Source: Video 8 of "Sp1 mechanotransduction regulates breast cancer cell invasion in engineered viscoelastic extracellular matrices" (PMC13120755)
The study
The authors embed breast epithelial and breast cancer cells in 3D alginate-collagen I hydrogels whose stiffness (soft or stiff), stress relaxation (slow or fast) and collagen density (low 0.5 mg/ml or high 2 mg/ml) are set independently, giving eight matrices, and study cell shape, invasion, migration and gene expression.

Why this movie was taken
It belongs to the single-cell migration assay. Human MDA-MB-231 metastatic breast cancer cells, labelled with the membrane dye R18 (shown white on black), were filmed live by confocal microscopy (10x air objective) from day 2 after encapsulation. Single panel; the analysis used maximum projections of a 100 µm thick stack. The caption gives only the number; from the text and video order, the matrix is probably stiff, fast-relaxing, high collagen, with no drug treatment mentioned. Recording lasted about 16 h. The printed clock runs 0:00:00 to 0:01:06 over about 67 distinct frames, so it seems to count frames rather than real time (roughly 15 min per frame, inferred). Scale bar 200 µm.

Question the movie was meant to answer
How do individual cells move and change shape over time in this matrix?

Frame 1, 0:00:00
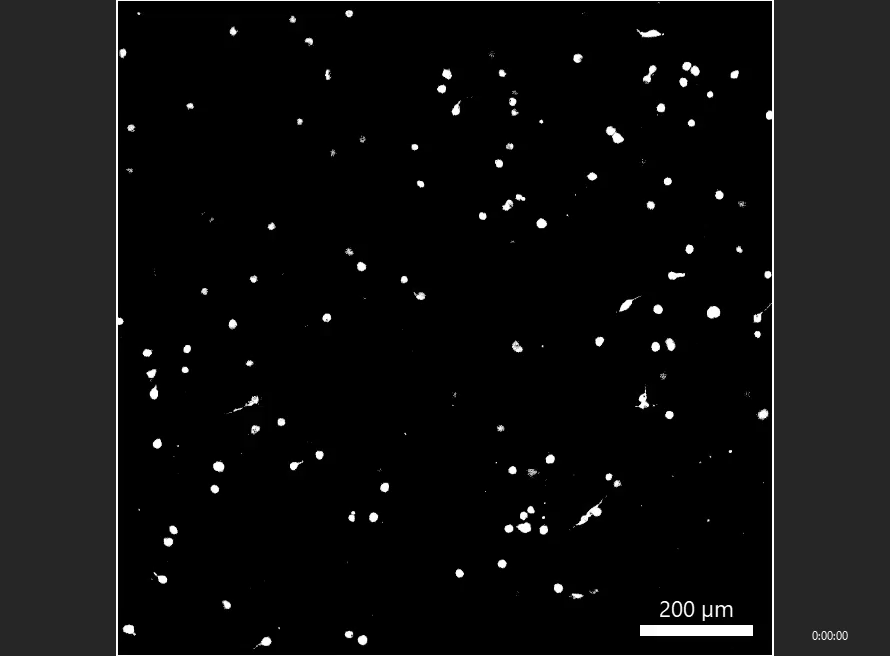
These MDA-MB-231 cells sit individually inside an alginate-collagen I gel, and the question is whether each can deform, grip and move through it. Alginate offers mammalian cells no adhesion sites and their enzymes cannot degrade it [PMC6175826]; it sets the stiffness and, as its crosslinks rearrange, how quickly stress relaxes. Collagen I supplies fibres that integrins can bind. In other 3D matrices, this mesenchymal-like line extends actin-driven protrusions, anchors them to the matrix, and pulls its body forward by myosin contraction. If the mesh is far smaller than a cell, as in related alginate gels, cutting collagen alone should not open it: in plastic alginate-basement-membrane gels, this line pushes channels open without proteases [PMC6175826]. Fast relaxation should ease such pushing. The matrix here is probably stiff, fast-relaxing and collagen-rich.

Two days after encapsulation, most cells remain compact and round, about 15 µm across, and well separated, so most have not visibly polarised. A minority have broken symmetry: several are spindles with thin, tapering processes, one extends processes in several directions, and a long spindle of roughly 70–90 µm including its faint tips touches or overlaps a rounded cell. These cells have probably found collagen to hold, though R18 outlines membrane, not adhesions or fibres. Speckled, faint cells probably lie at the edge of the imaged depth. One frame cannot show which cells migrate; processes alone do not prove movement.

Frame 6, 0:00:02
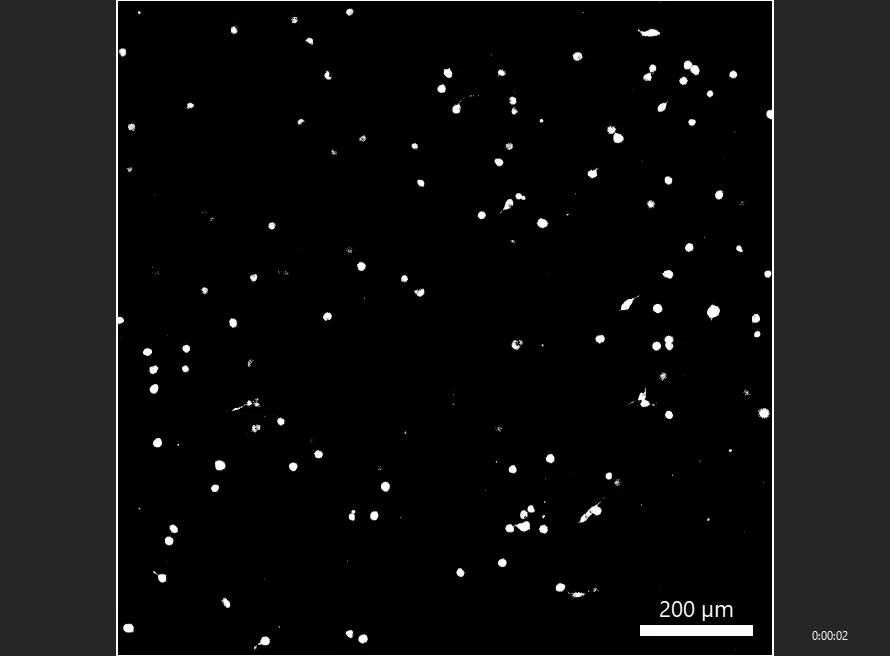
Several cells are withdrawing the processes they held half an hour ago (inferred timing), so early polarity here is reversible. A cell with a blunt arm, one with a long thin process near the field's edge, and at least two teardrop-shaped cells have pulled in and become nearly round. Their bodies barely moved, so these processes were probably probes whose collagen attachments failed or were released, letting cortical myosin tension round the cell up.

Other cells do the opposite: a rounded cell has become tapered, another has grown a tail, and the multi-process cell has put out a thin lateral branch. The long spindles persist, though their tips shorten. Protrusion is thus cycling faster than translocation, and most cells remain round and in place; the slight common shift is drift.

One oval body has resolved into two touching round ones. This could be a division finishing or two overlapping cells separating; a membrane dye without a chromatin marker cannot decide.

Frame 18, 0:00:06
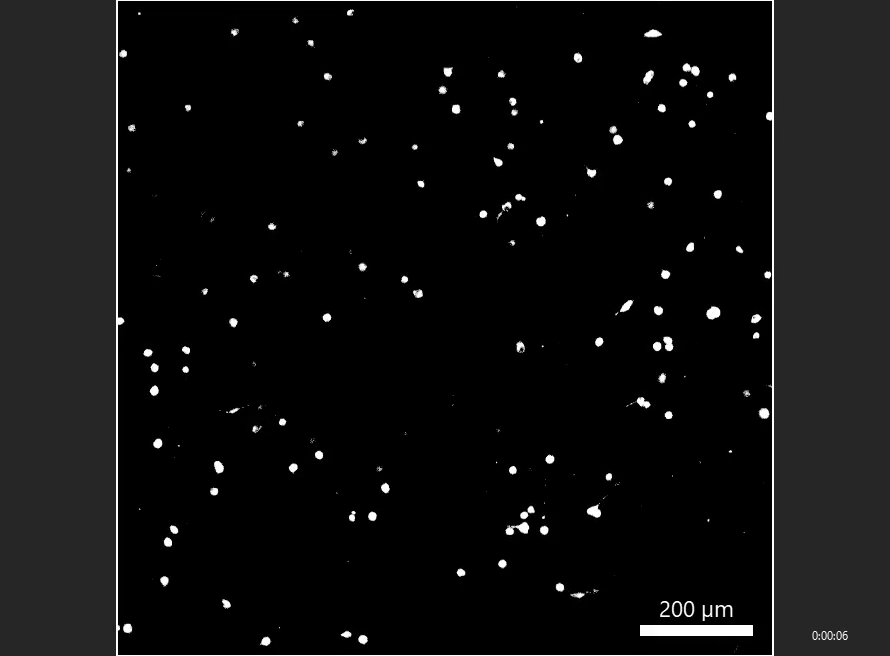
Polarised cells are now exchanging one end for another, so polarity is unstable as well as reversible. One spindle resorbs its process on one end while a new one grows from the opposite end, its body barely moving over about an hour (inferred). The long spindle beside the rounded cell loses its outer process and draws its bulk up against that neighbour, keeping a fine thread on the far side; the combined body covers nearly twice the area of a single round cell, so these are probably two cells pressed together or overlapping in depth. Probably, Rac-driven actin protrusion shifts between ends as collagen grips fail and myosin pulls the slack back.

Other probes are lost: a long thin process breaks into beads and vanishes, a teardrop cell rounds up, and the multi-process cell keeps mainly its lateral branch.

One cell may have advanced: a thin spindle's bright bulk now lies some 15–25 µm along its process, with threads ahead and behind, suggesting a squeeze along a permissive track. Changing depth could mimic this. Most round cells stay put.

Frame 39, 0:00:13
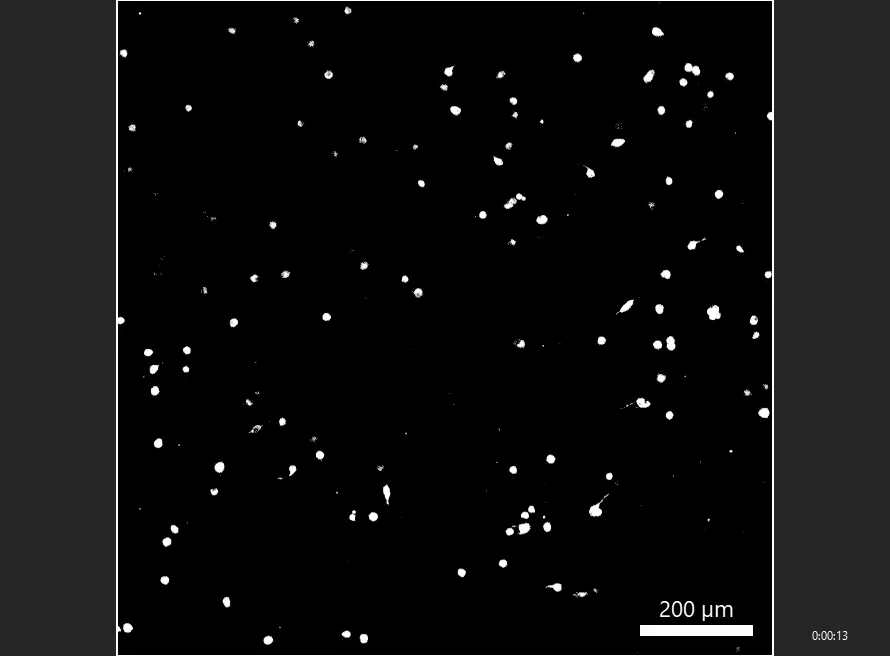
More round cells break symmetry over about 1.75 hours (inferred timing), so compactness is not a fixed inability to protrude. At least four push out a tapered process, and one becomes a full spindle, while their centres barely move: they extend before they translocate, probably because collagen grips are not yet firm enough for myosin to pull against.

Probes remain short-lived. One cell extends and fully resorbs a process within this interval, and the multi-process cell loses its lateral branch for about half an hour and then regrows long threads on the same side, so it probes one direction again. A two-horned cell keeps one horn and lengthens it, as if competing fronts resolved to a winner. A cell with a long curved tail draws it in within about half an hour, consistent with contraction after release.

The thin spindle that seemed to advance goes back: its bulk holds its forward position for about an hour, then returns roughly 20 µm toward where it started, rounding into a small, faint body. Its front probably lost its grip and the cell recoiled along its own track, so this was an excursion rather than a step, though its dimming suggests it also changes depth.

A large round body becomes two-lobed, then several-lobed: division, blebbing or a cluster loosening are all possible.

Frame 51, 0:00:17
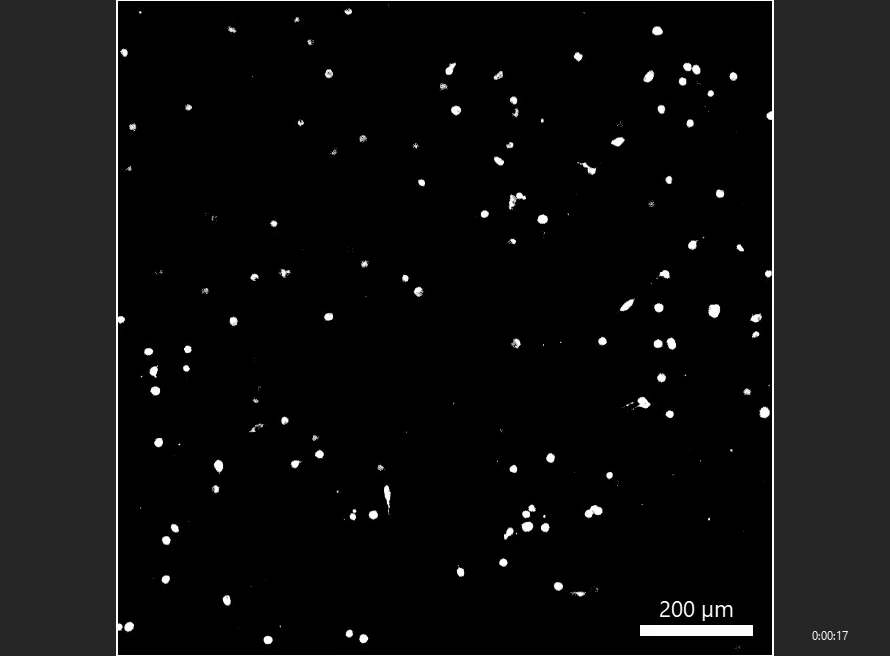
Retraction outpaces new outgrowth in the lower right over roughly an hour (inferred timing). The cell with the longest straight process holds it for about half an hour, then loses it within one frame step, leaving a lobed body in almost the same place. That abruptness fits failure of a collagen grip followed by myosin-driven recoil. The lobes appeared while the process was still out, so mitotic rounding is a poor explanation. This is the former long spindle pressed against its round neighbour, so the lobes are best read as two cells, one of which has just let go. A tailed cell near the bottom also rounds up.

The large several-lobed body smooths and compacts again, which weakens the earlier division and loosening ideas and favours reversible blebbing or a shifting cluster.

Elsewhere, protrusion continues: a rounded cell in the lower cluster and another near the upright spindle group grow fine processes, and a lower-centre spindle lengthens its tail. Another cell thickens its process into a dumbbell, perhaps pushing cytoplasm into it. Most round cells remain in place, so probing still rarely becomes travel.

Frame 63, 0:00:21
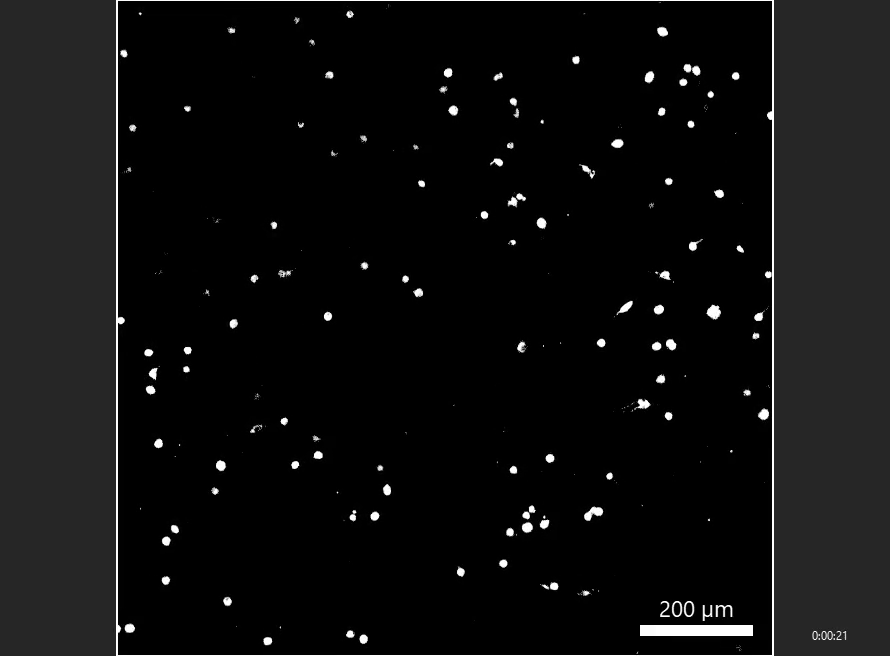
Cells keep trading shape with little gain in distance, and loss of a process is again sudden. The lower-centre spindle that had been lengthening its tail holds it for about 45 minutes (inferred timing), then becomes a compact oval within one frame step, its body staying at the broad end. As with the earlier abrupt retraction, a collagen grip probably failed or was released, letting myosin recover the slack.

A round cell near the bottom does the reverse: it tapers within one step and stretches, then its main body rounds up again but keeps a thin process in the same direction, with its mass about 10 µm nearer that process. It probably still holds matrix there. A lower-cluster cell loses, briefly regrows and loses its taper again, while a lobed cell near the top rounds up.

Toward the right, two cells grow fine processes and a spindle lengthens its tail. The large body there turns scalloped again, favouring recurrent blebbing or a shifting cluster over division. The cell with paired threads keeps them but barely advances, so persistence alone does not produce travel.

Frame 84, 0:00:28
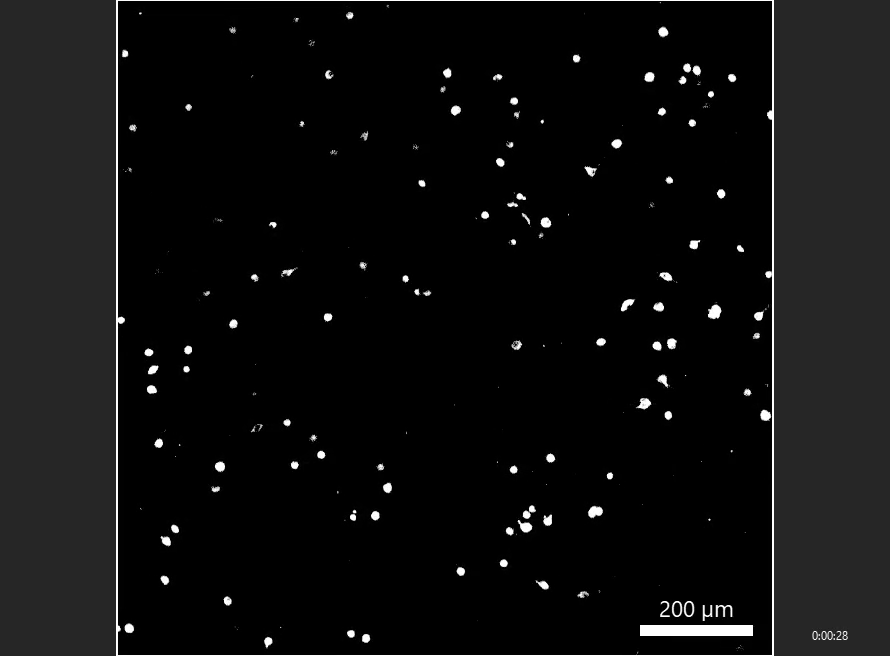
Two cells now pair shape change with displacement. The bottom cell moves its body about 20 µm into its thin process over roughly 1.75 hours (inferred timing), ending as a short spindle. The process was therefore its front, whose collagen grip probably held while myosin pulled the cell body forward. In the upper centre, the lobed cell that once had a curved tail shoots out an arm about 30 µm long within one frame step. At the next step the arm appears as a slender, separate body some 30 µm away while the original body is left small and ragged. Because the two were continuous first, this is probably one cell stretched thin, with a connection too faint or too deep to see, perhaps passing through a narrow gap.

Elsewhere, grips fail: the paired-thread cell draws in its long threads without advancing, and several tapered cells round up. A right-hand cell grows and keeps a tail, while a nearby spindle bends into a crescent, perhaps redirecting its front.

One round cell left of centre widens, then resolves into two small, similar bodies. Division fits better here than elsewhere, but their dimness leaves fragmentation possible.

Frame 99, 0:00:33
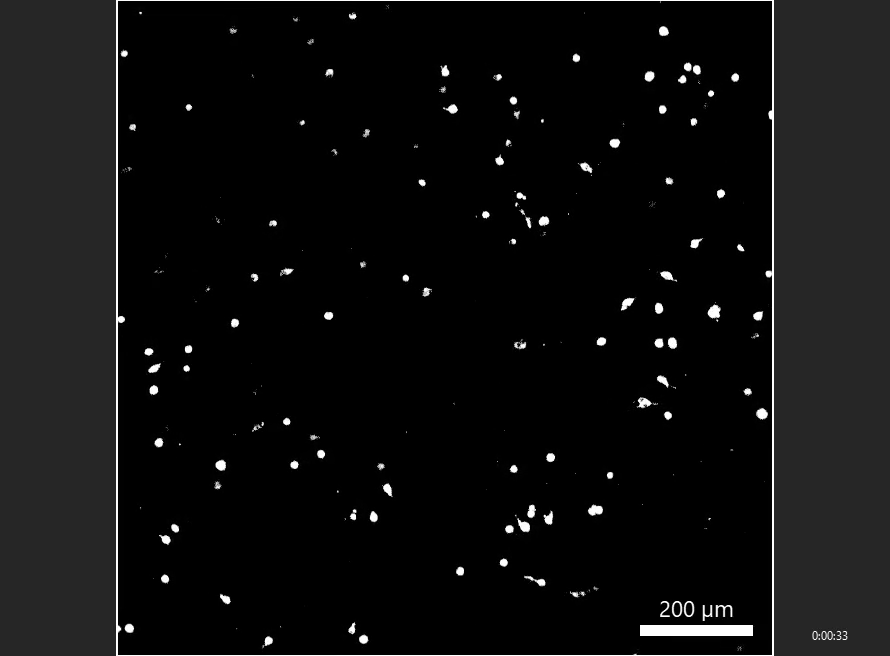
Outgrowth outweighs retraction over about 1.25 hours (inferred timing). At least five compact cells, two near the top and three toward the bottom, break symmetry with short tapers, while several right-hand cells sharpen into spindles. Their bodies hardly move, so they are probably still testing collagen for a grip. The crescent cell straightens around its leading process, and a triangular cell becomes a spindle with a new process on its opposite side, shifting only about 10 µm.

The bottom cell that had advanced sends out a thin process about 25 µm long but gains no further ground, so a successful step is followed by renewed probing.

In the upper centre, a thread now links the slender body back toward the shrinking scrap, favouring one stretched cell with its bulk at the far end. The small pair left of centre becomes one speckled body, weakening my division reading; a cell temporarily pinched into a dumbbell fits better, though overlap or depth change remains possible.

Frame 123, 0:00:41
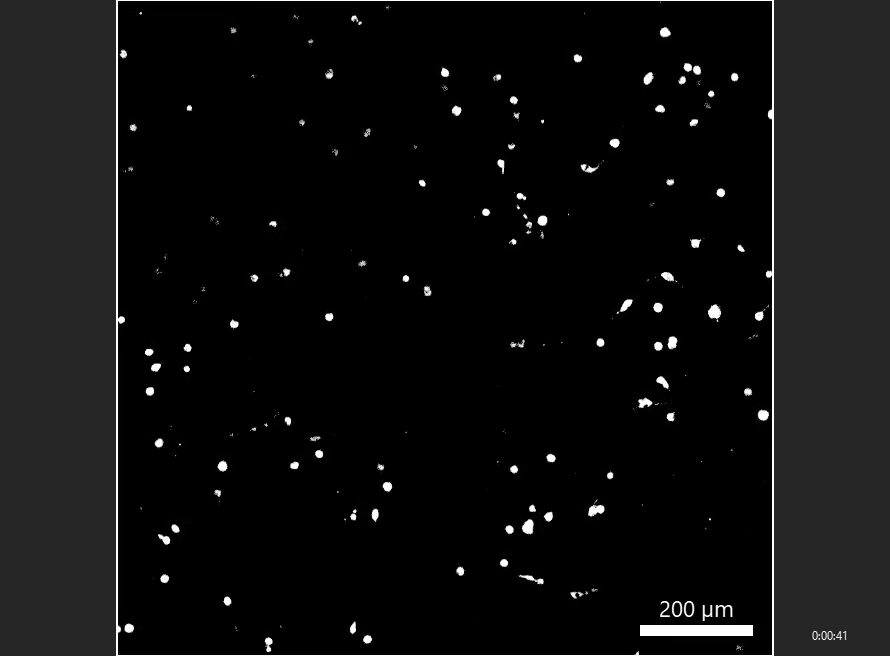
Cells on the right now extend from one end or both, while many probes elsewhere are withdrawn over about 2 hours (inferred timing). One right-hand spindle holds opposing fine processes, yet its body hardly shifts. Opposing collagen grips could balance the pull, so a cell under tension need not travel. The former crescent cell first loses its old leading process and shortens, then grows a long thin one from the opposite end along the same axis: another polarity reversal without travel. Late in the interval, a cell in the upper centre-right draws out a long curved process, perhaps following a bent fibre.

The bottom cell keeps feeding material forward: its process thickens and lengthens while the rear body shrinks to a small knob that stays where it was, so its centre of mass gains only about 8 µm. The front has probably found a grip, but the rear has not come free, which makes this stretching rather than a completed second step. In contrast, several tapered cells, including ones at the far left and lower centre, round up in place.

The slender upper-centre body breaks into beads and scraps, so thinning, fragmentation or leaving the imaged depth now compete with my stretched-cell reading. One member of the right-hand pair becomes two-lobed; since it showed two lobes early in the recording and merged since, two overlapping cells sliding apart are likelier than division.

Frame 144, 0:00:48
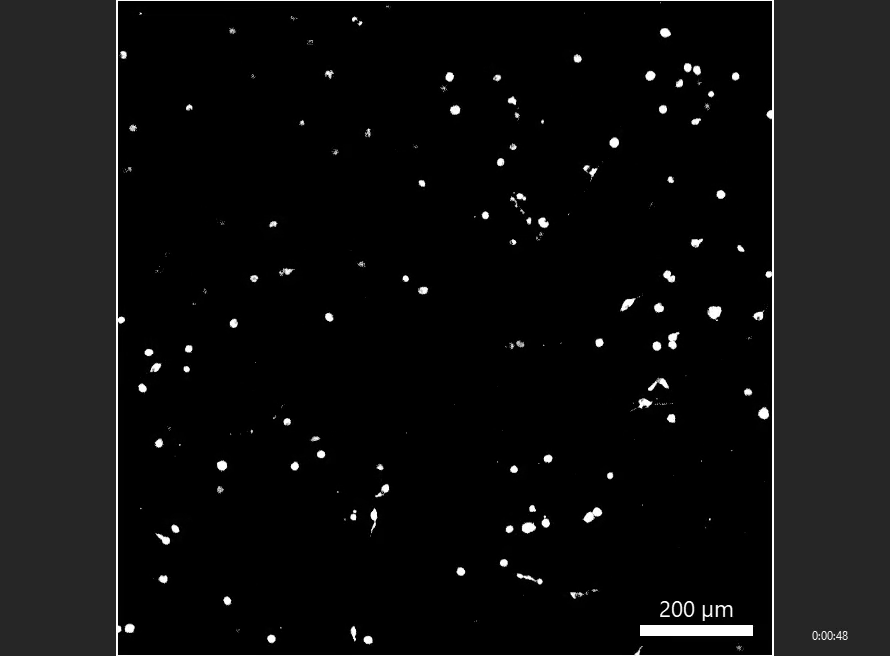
The balance between opposing ends breaks in two right-hand cells over about 1.75 hours (inferred timing). The spindle held by fine processes on both sides loses them, and its oval body then abruptly becomes two small touching lobes. Failed collagen grips and recoil could explain the shortening; division, blebbing or a hidden neighbour could explain the lobes. Its long-tailed neighbour withdraws that tail and extends a process from the opposite end, its body barely moving: another polarity reversal.

A round cell at the far left moves without any visible long process: it bulges a lobe on one side within one frame step, its bulk follows into the lobe, and it is round again about 10 µm away within half an hour. Its area stays the same, so division is unlikely; this resembles bleb-driven, amoeboid movement, a second way to gain ground.

Below the reversing spindle, a compact, bent cell grows a second arm late in the interval, forming an inverted V. Having two fronts at an angle probably lets it sample different fibre directions, but it gains little ground. In the lower centre, two adjacent cells extend gradually, one from a fully round shape, while an upper-centre tailed cell rounds up. The bottom cell stays stretched with its rear knob in place, so its advance has stalled.

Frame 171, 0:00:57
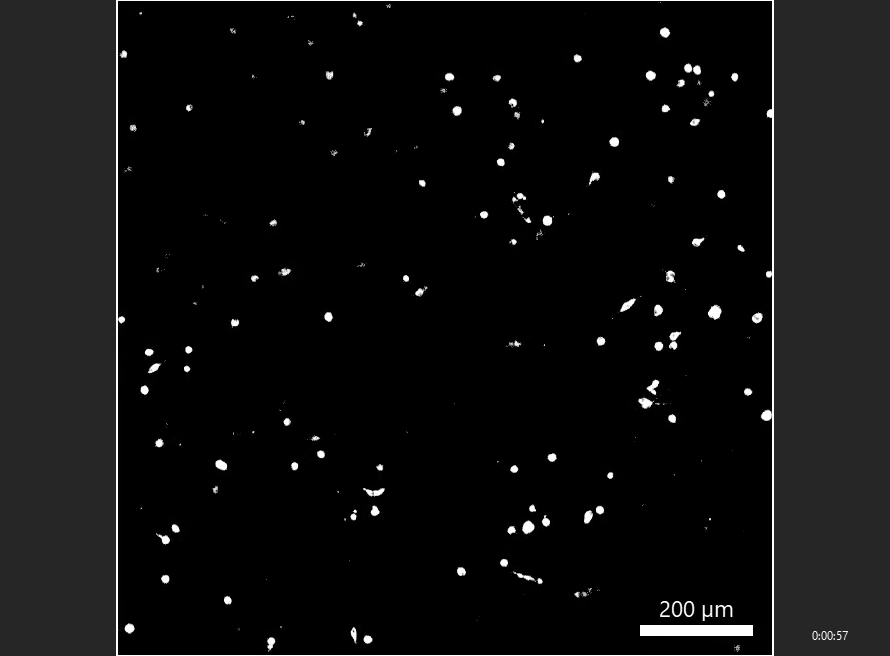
Two cells now turn shape into small steps over about 2.25 hours (inferred timing). In the lower centre, the upper of the two adjacent cells extends a process sideways, thickens its far end into a dumbbell, then shifts its bulk about 15–20 µm into it, ending as a crescent with a taper at each end. Its front grip probably held while myosin drew the body forward. Its neighbour shows the alternative: its tail collapses early and abruptly, and it rounds up and stays put.

On the right, the inverted-V cell first arches, then loses one arm and gathers along the other, its centre shifting about 10 µm; by the end a second arm has broken out at a new angle. One front thus won only briefly, and without much travel. In the upper right, a forked cell becomes a teardrop lying roughly 15 µm toward its former tail, and another cell stretches across to a neighbouring pair for about half an hour before recoiling.

The two-lobed right-hand cell becomes ragged and speckled rather than forming two clean daughters, weakening division and favouring vigorous blebbing or early death. The upper-centre beads briefly rejoin into a strand, so a thin, dim process now seems likelier than complete fragmentation.

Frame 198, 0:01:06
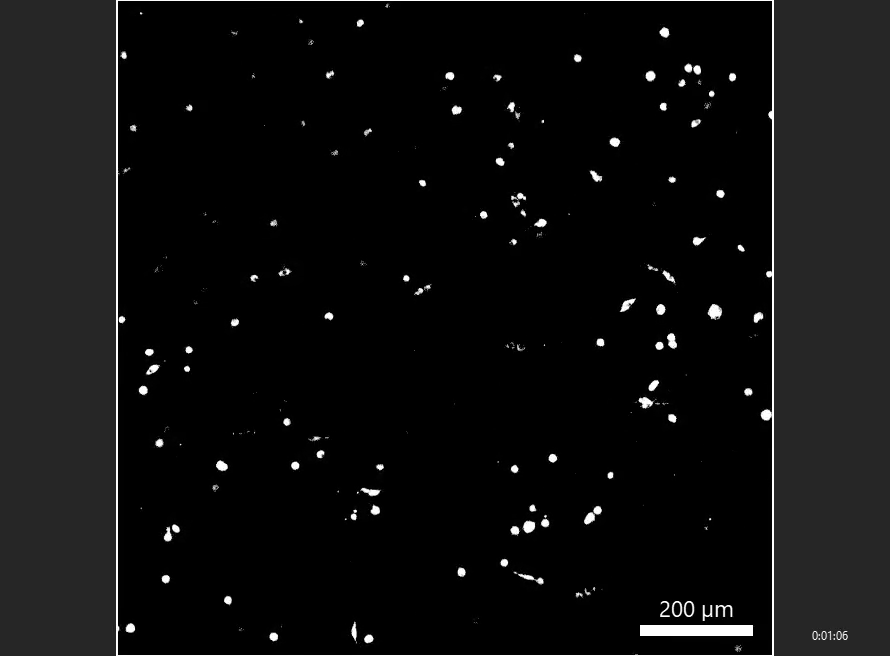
A ragged, speckled cell on the right, probably the one I suspected was dying, repolarises within about an hour (inferred timing). It throws out a fine, broken-looking process, then narrows into a spindle spanning roughly 55–60 µm and holds it to the end. That makes early death unlikely; blebbing before renewed protrusion fits better. Its body stays put, so the grip has not yet produced a step.

Nearby, the former inverted-V cell and a small tapered cell become compact, while the upper-right teardrop loses its tail, rounds up and later bulges on the other side. A round cell beside the upper-centre strand shifts about 10 µm toward it and tapers, but this mostly undoes an earlier shift away, so it is wandering in place. At the lower left, a tailed cell keeps its process for most of the interval, then replaces it with one in a new direction.

By the last frame, most cells are still round and near where they started. In this matrix, probing is frequent but only occasionally becomes a short advance. Lost grips explain part of this, but not all: the lower-left cell had held its tail for most of about 6.5 hours without following it. Perhaps the body, with its stiff nucleus, often cannot open the mesh wide enough. In plastic alginate-basement-membrane gels, this line needs Rho-driven contractility to migrate but not to protrude [PMC6175826].

